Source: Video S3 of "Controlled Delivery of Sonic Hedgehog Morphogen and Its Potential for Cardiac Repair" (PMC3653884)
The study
The authors load the morphogen Sonic hedgehog (Shh) into a coacervate, a phase-separated droplet system of heparin and a synthetic polycation (PEAD) meant to release it slowly, and test what free or coacervate-delivered Shh does to cultured heart cells.

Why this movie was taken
It belongs to the oxidative stress assay. Primary cardiomyocytes from 1-2 day old Sprague-Dawley rat pups were plated on fibronectin in 24-well plates and cultured for 2 days, by which time they contracted spontaneously at about 1 beat per second. This group was then pre-treated for 48 h with 500 ng/ml Shh in the coacervate and exposed to 200 µM H2O2 in serum-free medium for 2 h. The movie was taken in the centre of a well just before harvest for a caspase-3 assay. Companion movies show a control without Shh or H2O2, and a free Shh group with H2O2. Single greyscale panel, standard light microscopy on an inverted microscope, no fluorescent marker. Frame interval, duration and scale are not given.

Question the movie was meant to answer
What is the contractile behaviour of the cardiomyocytes across the field at the end of this treatment?

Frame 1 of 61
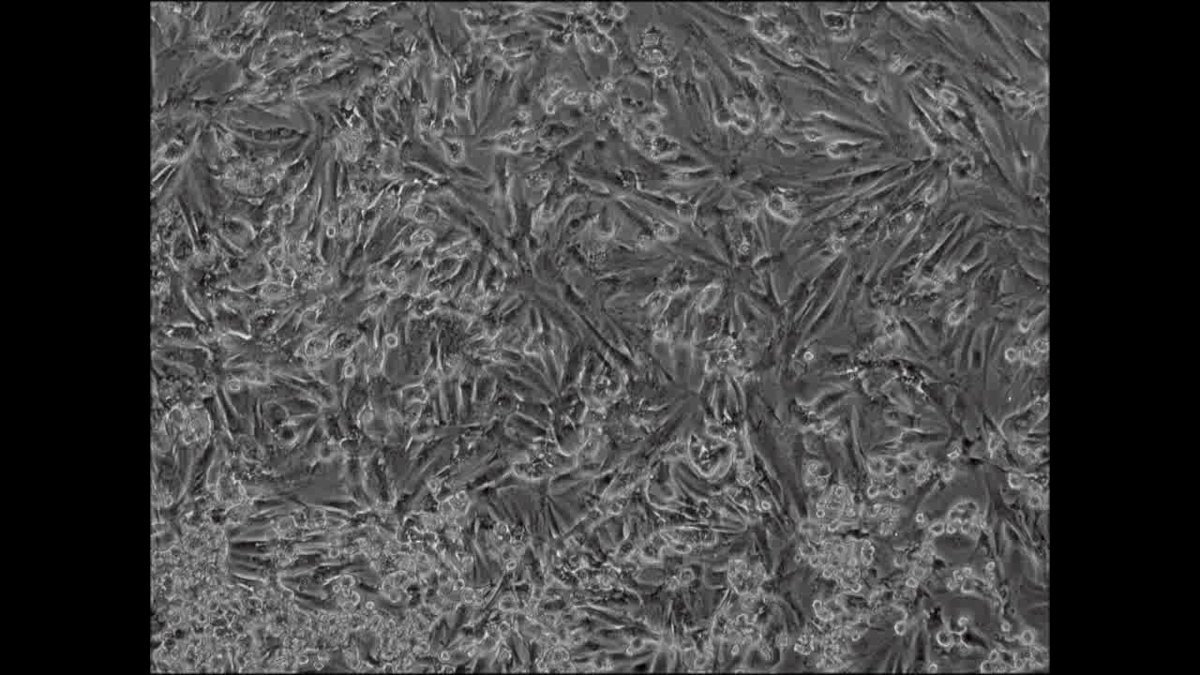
Neonatal rat cardiomyocytes here form a nearly continuous sheet on fibronectin, probably mixed with cardiac fibroblasts, which unlabelled phase-type contrast cannot reliably tell apart from them. In such cultures, spontaneously depolarising myocytes set the rhythm. Each action potential opens L-type calcium channels, triggering calcium release from the sarcoplasmic reticulum, and the myofibrils shorten. Gap junctions pass the excitation from cell to cell, so a well-coupled sheet beats as one. From other work, H2O2 disturbs this by oxidising calcium-handling proteins and damaging mitochondria, which can cause arrhythmia, arrest and caspase-3-dependent death. Shh, released from the coacervate during the 48 h before, may counter this through Patched–Smoothened survival signalling; the movie tests whether coordinated beating persists.

After 2 h of peroxide, much of the sheet remains attached and spread: elongated cells lie side by side in bundles, and several bundles converge on shared foci, an arrangement that could carry tension between neighbours. Rounded, refractile cells are scattered over the sheet and crowd its lower margin, densest at the lower left. They may be dying and detaching, but poorly attached cells from plating would look similar. Spread cells are not necessarily functional, and one frame cannot show contraction, so beating and its synchrony remain open.

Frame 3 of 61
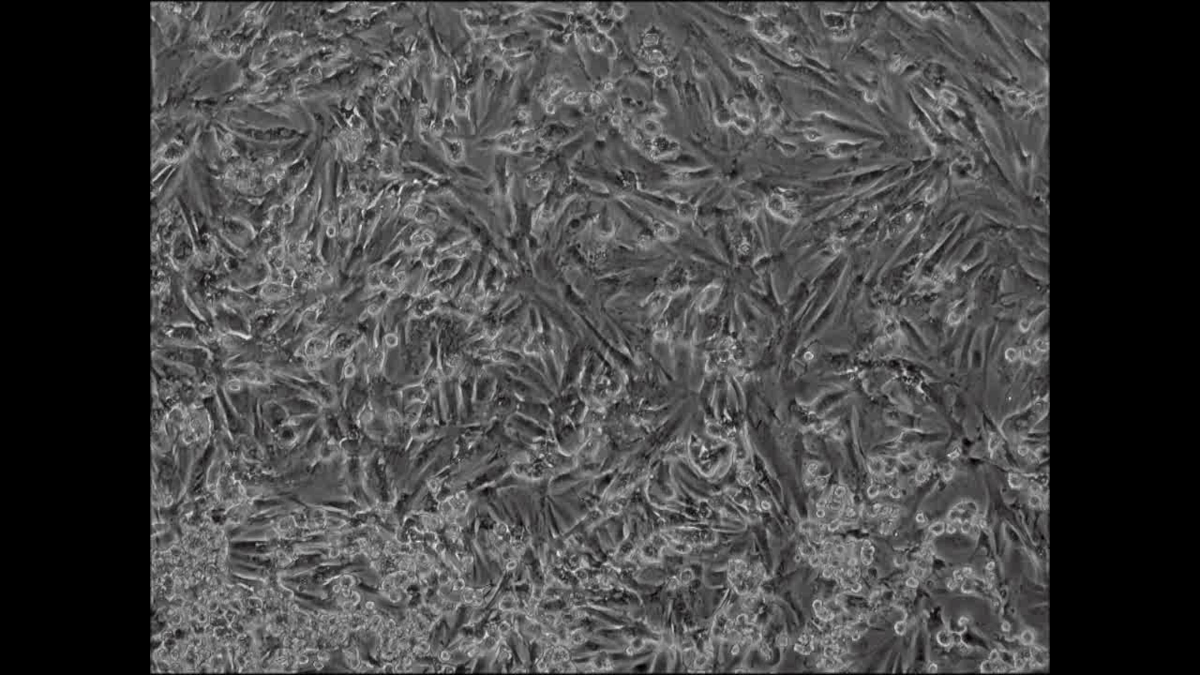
Scattered myocytes across the sheet are probably already moving, each on its own, rather than one central group starting a beat. The most altered patches, each one or a few cells wide, include small cells beyond the upper end of the oblique bundle, cells below the dark granular patch, some of the elongated cells in the fan beside the bundle, and a cell out past the bundle's lower end. The granular patch and the bundle itself do not stand out from the background. The first images sharpen everywhere as the video starts, so single shifts are uncertain, but change at these sites exceeds that shared background.

If this is contraction, calcium-activated myofibrils are shortening cell by cell and tugging a little on their neighbours, with no common pull toward the foci. That would suggest excitation is not passing freely through gap junctions. Two images cannot show a cycle, so rhythm remains open. No spread cell rounds up or detaches, as expected over so short a stretch.

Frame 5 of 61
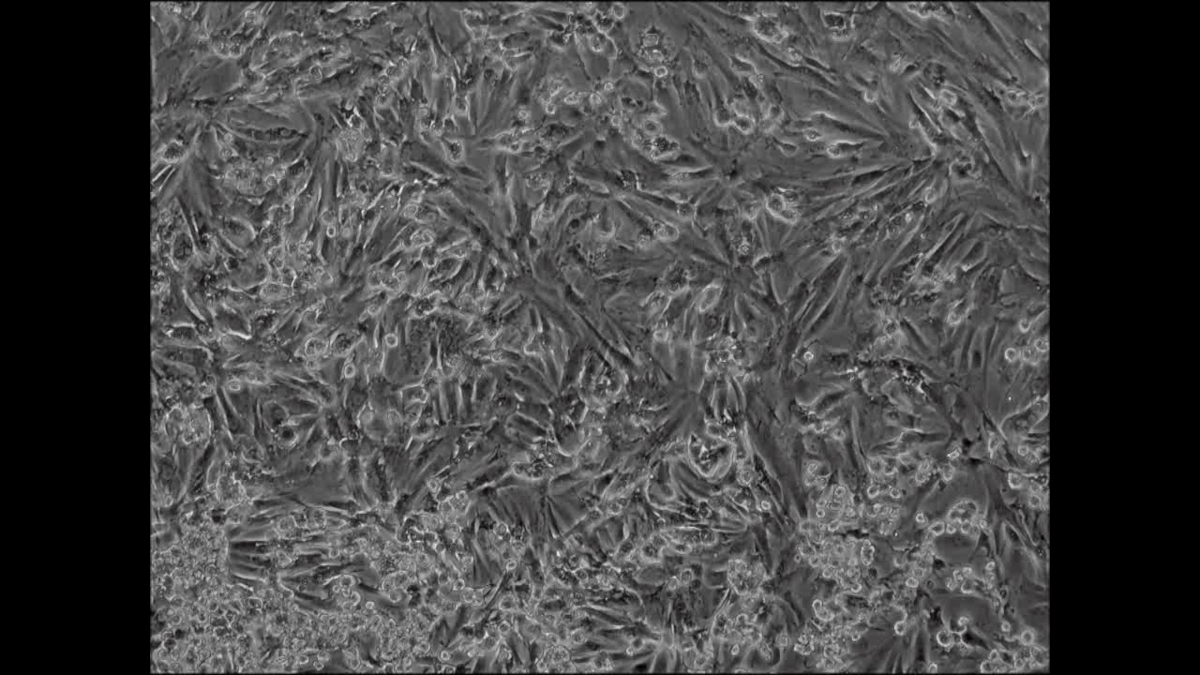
Individual myocytes keep twitching at scattered sites, without a shared beat. Movement is clear in the fan of elongated cells beside the oblique bundle, in the small cells beyond its upper end and below the granular patch, and in isolated cells elsewhere. The bundle's two ends, the cells clustered at its lower end and the crowded rounded cells at the lower left change no more than the background. Shifts are small, a few percent of a cell width, as expected for myofibrils pulling against fibronectin adhesions and stiff neighbours.

The background texture is still settling, but it does so evenly, whereas this motion is confined to particular cells. A well-coupled sheet would move together, so these cells are probably depolarising or releasing calcium locally. Peroxide is a plausible cause, but nothing here reports membrane voltage or calcium.

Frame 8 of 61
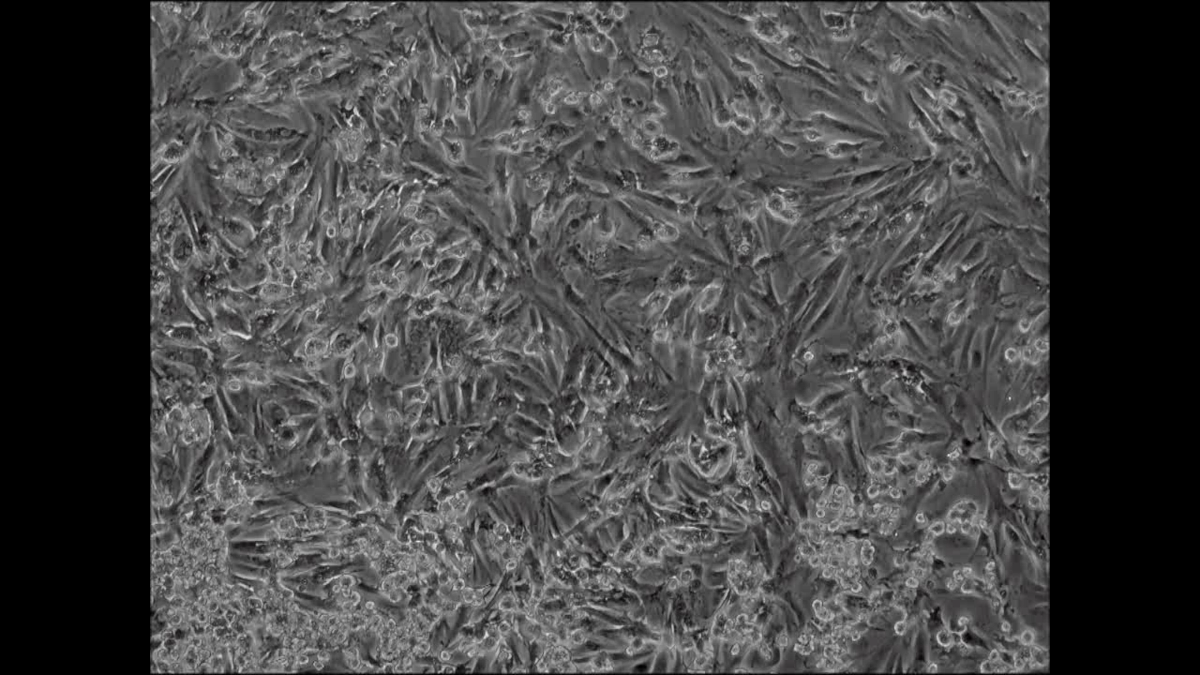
The same scattered myocytes are still contracting: they shift again, while the rest of the sheet stays still. Small cells beyond the upper end of the oblique bundle, cells below the granular patch and parts of the fan move by a few percent of a cell width, and each site moves independently of the others. The bundle's ends and the rounded cells at the lower left hold their places, so the dish is not drifting.

Recurrent motion confined to the same cells argues for active shortening and relaxation rather than passive displacement. The sheet as a whole is not in the pause of a common beat, because in a true pause all the coupled myocytes would be relaxed together. Local calcium release in poorly coupled cells is the likeliest explanation. Most of the field shows no motion, and there the cells may be relaxed, arrested or non-contractile fibroblasts.

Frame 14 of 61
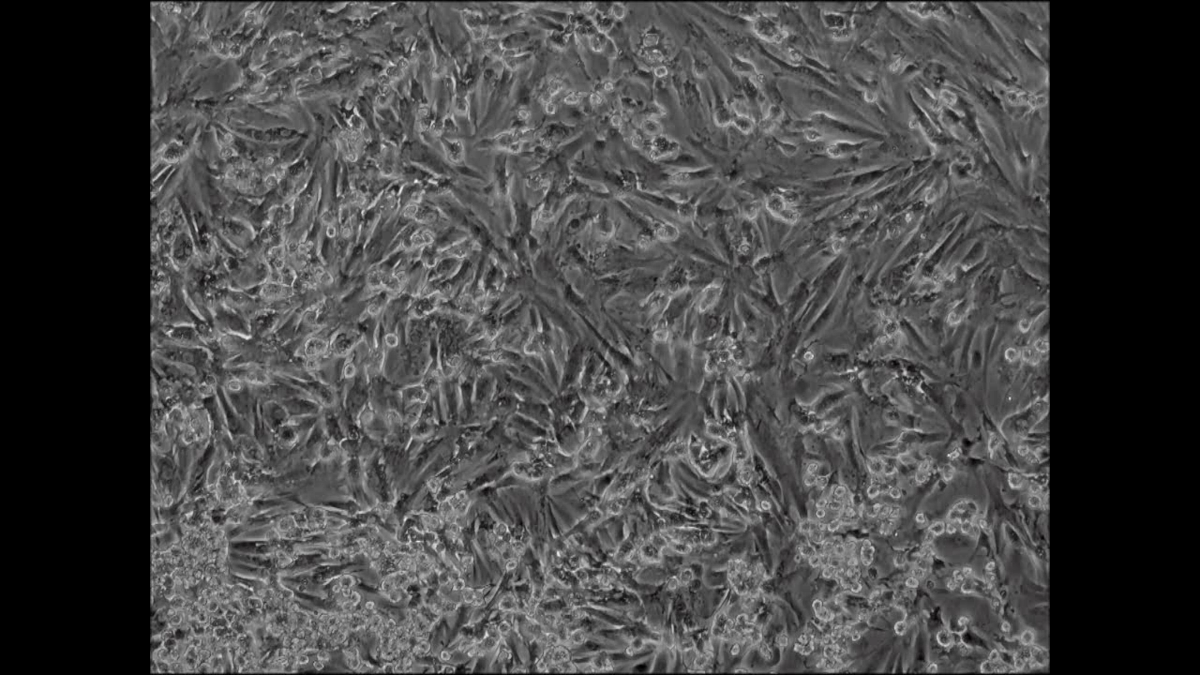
Myocytes twitch repeatedly at many separate sites over this interval. A cell out past the lower end of the oblique bundle makes the largest movements, about a tenth of a cell width at most; others in the fan, below the granular patch and beyond the bundle's upper end move by a few percent of a cell width. The positions change from one moment to the next in no shared direction or phase, and the cells clustered at the bundle's lower end stay still.

Excitation therefore seems confined to single cells or small groups. Gap-junction coupling could have failed, or spontaneous calcium release from an overloaded sarcoplasmic reticulum could be driving each cell separately; the contrast cannot distinguish them. Outlying bundles are not drawn toward their foci together, so there is no sheet-wide contraction. The persistence of twitching does show that some myocytes still have calcium release and working myofibrils after peroxide.

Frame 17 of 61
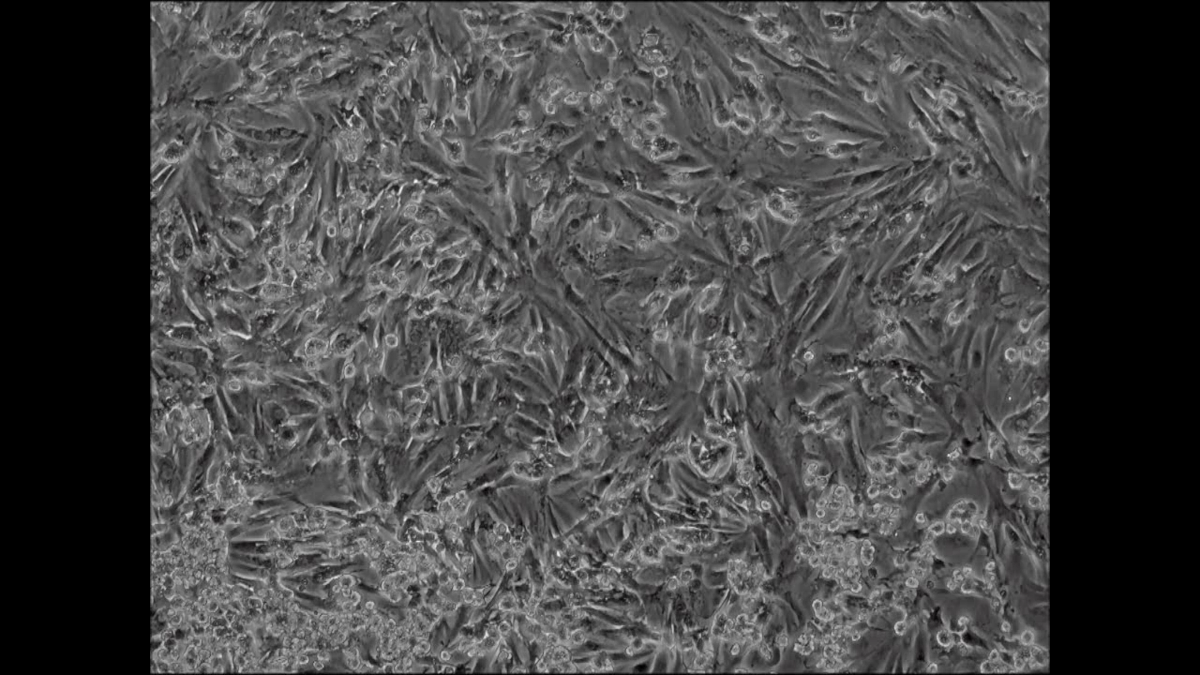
The uncoordinated twitching continues. Cells below the granular patch, small cells beyond the upper end of the oblique bundle, parts of the fan and the cell past the bundle's lower end all shift again by small amounts. The two ends of the bundle, the granular patch and the rounded cells at the lower left hold still.

The same sites stay active from image to image, so a fixed set of myocytes is probably firing again and again, each on its own schedule, while the cells between them do not follow. In a coupled sheet the fastest pacemaker captures the rest; here none does. Non-contracting cells between the active ones may be fibroblasts, or myocytes silenced or uncoupled by peroxide. Shortening remains too small to move the bundles, since few cells pull at once and well-anchored neighbours resist them.

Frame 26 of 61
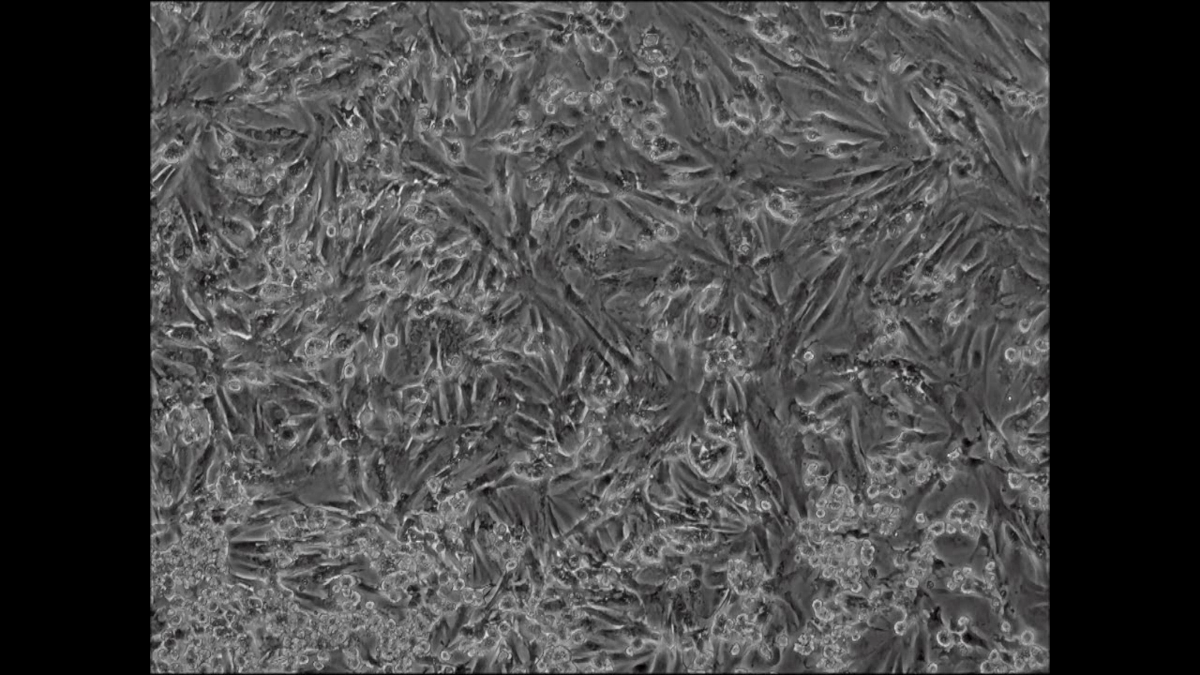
Myocytes at scattered sites twitch throughout this stretch, and no common beat appears. Individual cells move out and back within a few images, too often for one slow contraction, and sites near one another are no better synchronised than distant ones. The fan beside the oblique bundle and the cells below the granular patch are among the active areas; the bundle's ends stay in place, and the outlying bundles are not pulled in together.

The pattern resembles fibrillation at the scale of single cells: many independent contractions that nearly cancel, so the sheet produces little net movement. Peroxide could cause this by promoting extra depolarisations and calcium release. In rabbit ventricular myocytes, 200 µM H2O2 raised L-type calcium and late sodium currents and produced early afterdepolarisations (PMC3429029). Whether that happens here is a guess. Loss of synchrony, rather than complete loss of contractility, is the defect visible so far.

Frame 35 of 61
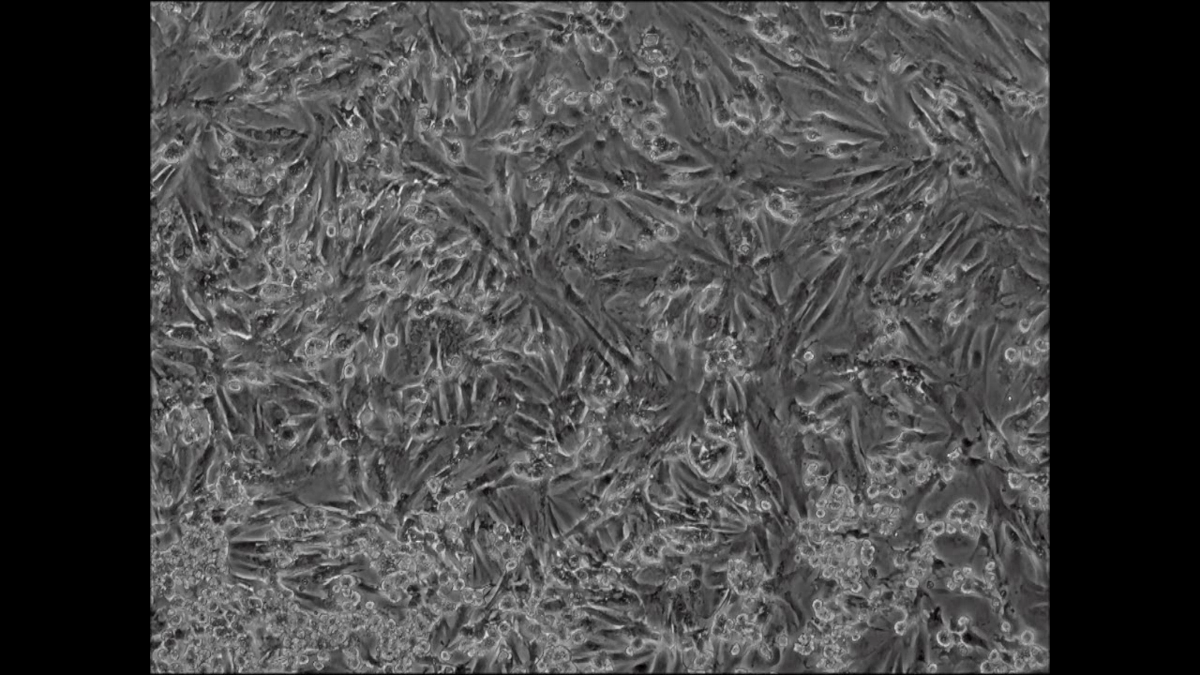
A small group of spread cells near the lower margin, among rounded clusters on the side away from the densest rounded mass, now makes one distinct contraction. These cells were still through frame 29, shift by a few percent of a cell width by frame 32 and hold the new position at frame 35. Two patches several cell widths apart move within the same image interval, so excitation probably spread between them through gap junctions, or a shared neighbour pulled on both. The sudden onset and held displacement fit an action potential with calcium release and sustained cross-bridge force.

Elsewhere the scattered myocytes, including those in the fan beside the oblique bundle, keep up their small, rapid, unsynchronised twitching and do not join in. Local coupling therefore survives in at least one small group, while the sheet as a whole is not driven by one pacemaker. Relaxation of the new contraction has yet to be seen.

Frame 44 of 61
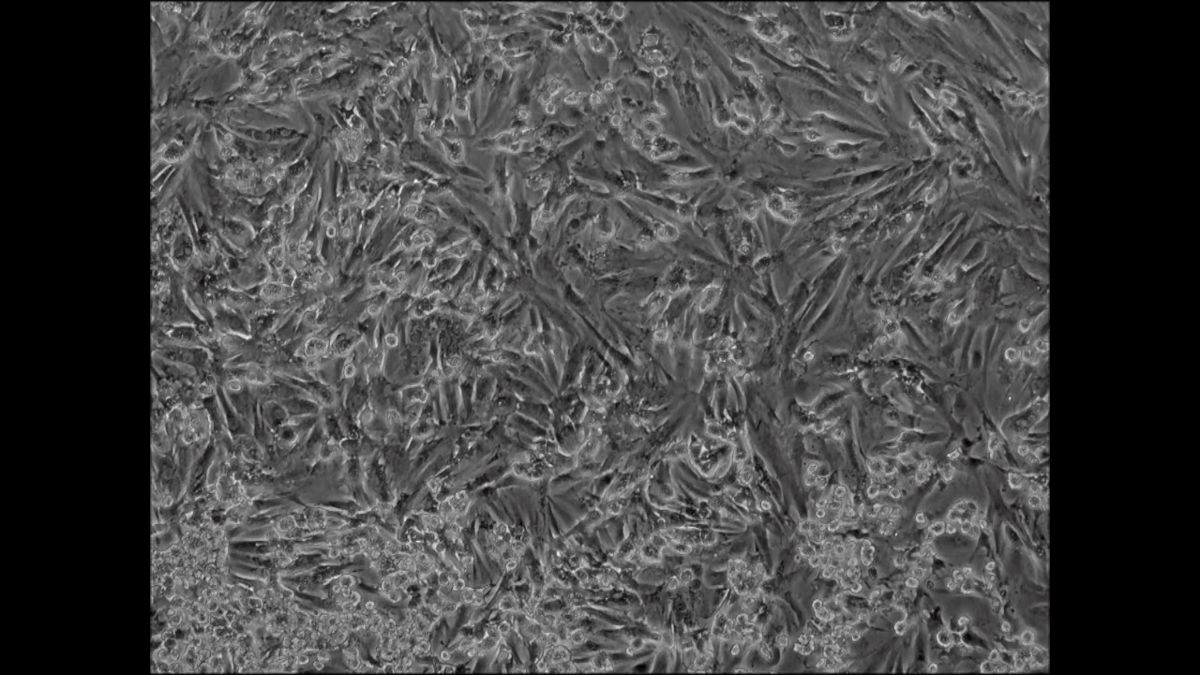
The group of cells near the lower margin completes its twitch: still shortened at frame 38, the cells move back by frame 41 and have recovered more than half of their displacement by frame 44. This is the clearest contraction and relaxation cycle so far. Calcium is presumably being pumped back into the sarcoplasmic reticulum, cross-bridges detach, and stretched adhesions and neighbours restore length. The return to the starting position argues against cell retraction or detachment.

The other active myocytes go on twitching separately, with a marked shift in part of the fan beside the oblique bundle between frames 35 and 38. They neither pause nor contract with the lower group. Two kinds of activity thus coexist: a slow, full twitch shared by a small coupled group, and faster, smaller movements in scattered single cells. Most of the sheet, including the ends of the oblique bundle and the rounded mass at the lower left, remains still.

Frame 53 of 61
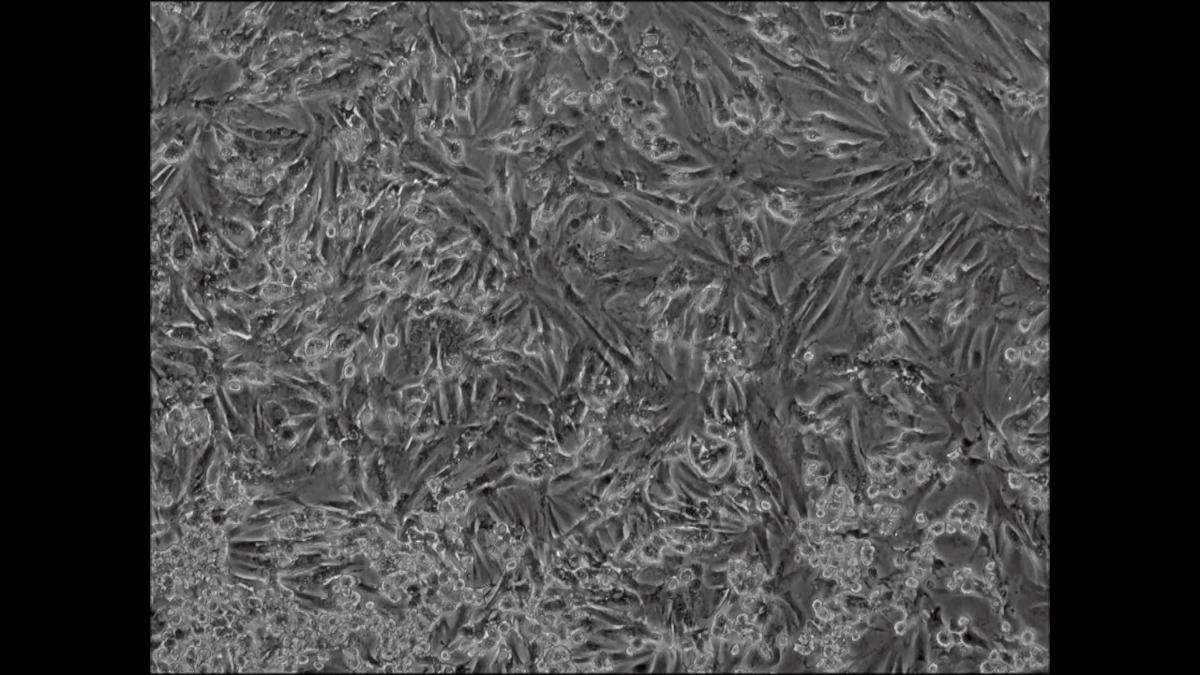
Scattered myocytes continue to twitch independently, while the lower-margin group that contracted earlier has settled near its resting position and does not fire again in this interval. The cell past the lower end of the oblique bundle, the cells below the granular patch and parts of the fan all move from image to image, and no site leads the others. The cells clustered at the bundle's lower end and the rounded mass at the lower left stay still.

The continued activity shows that these myocytes have not arrested or locked into contracture: they relax between movements, so calcium is being removed as well as released. What is missing is a wave that recruits the neighbours. The rounded cells do not visibly increase, but this interval is too short to reveal ongoing death or any protection by Shh.

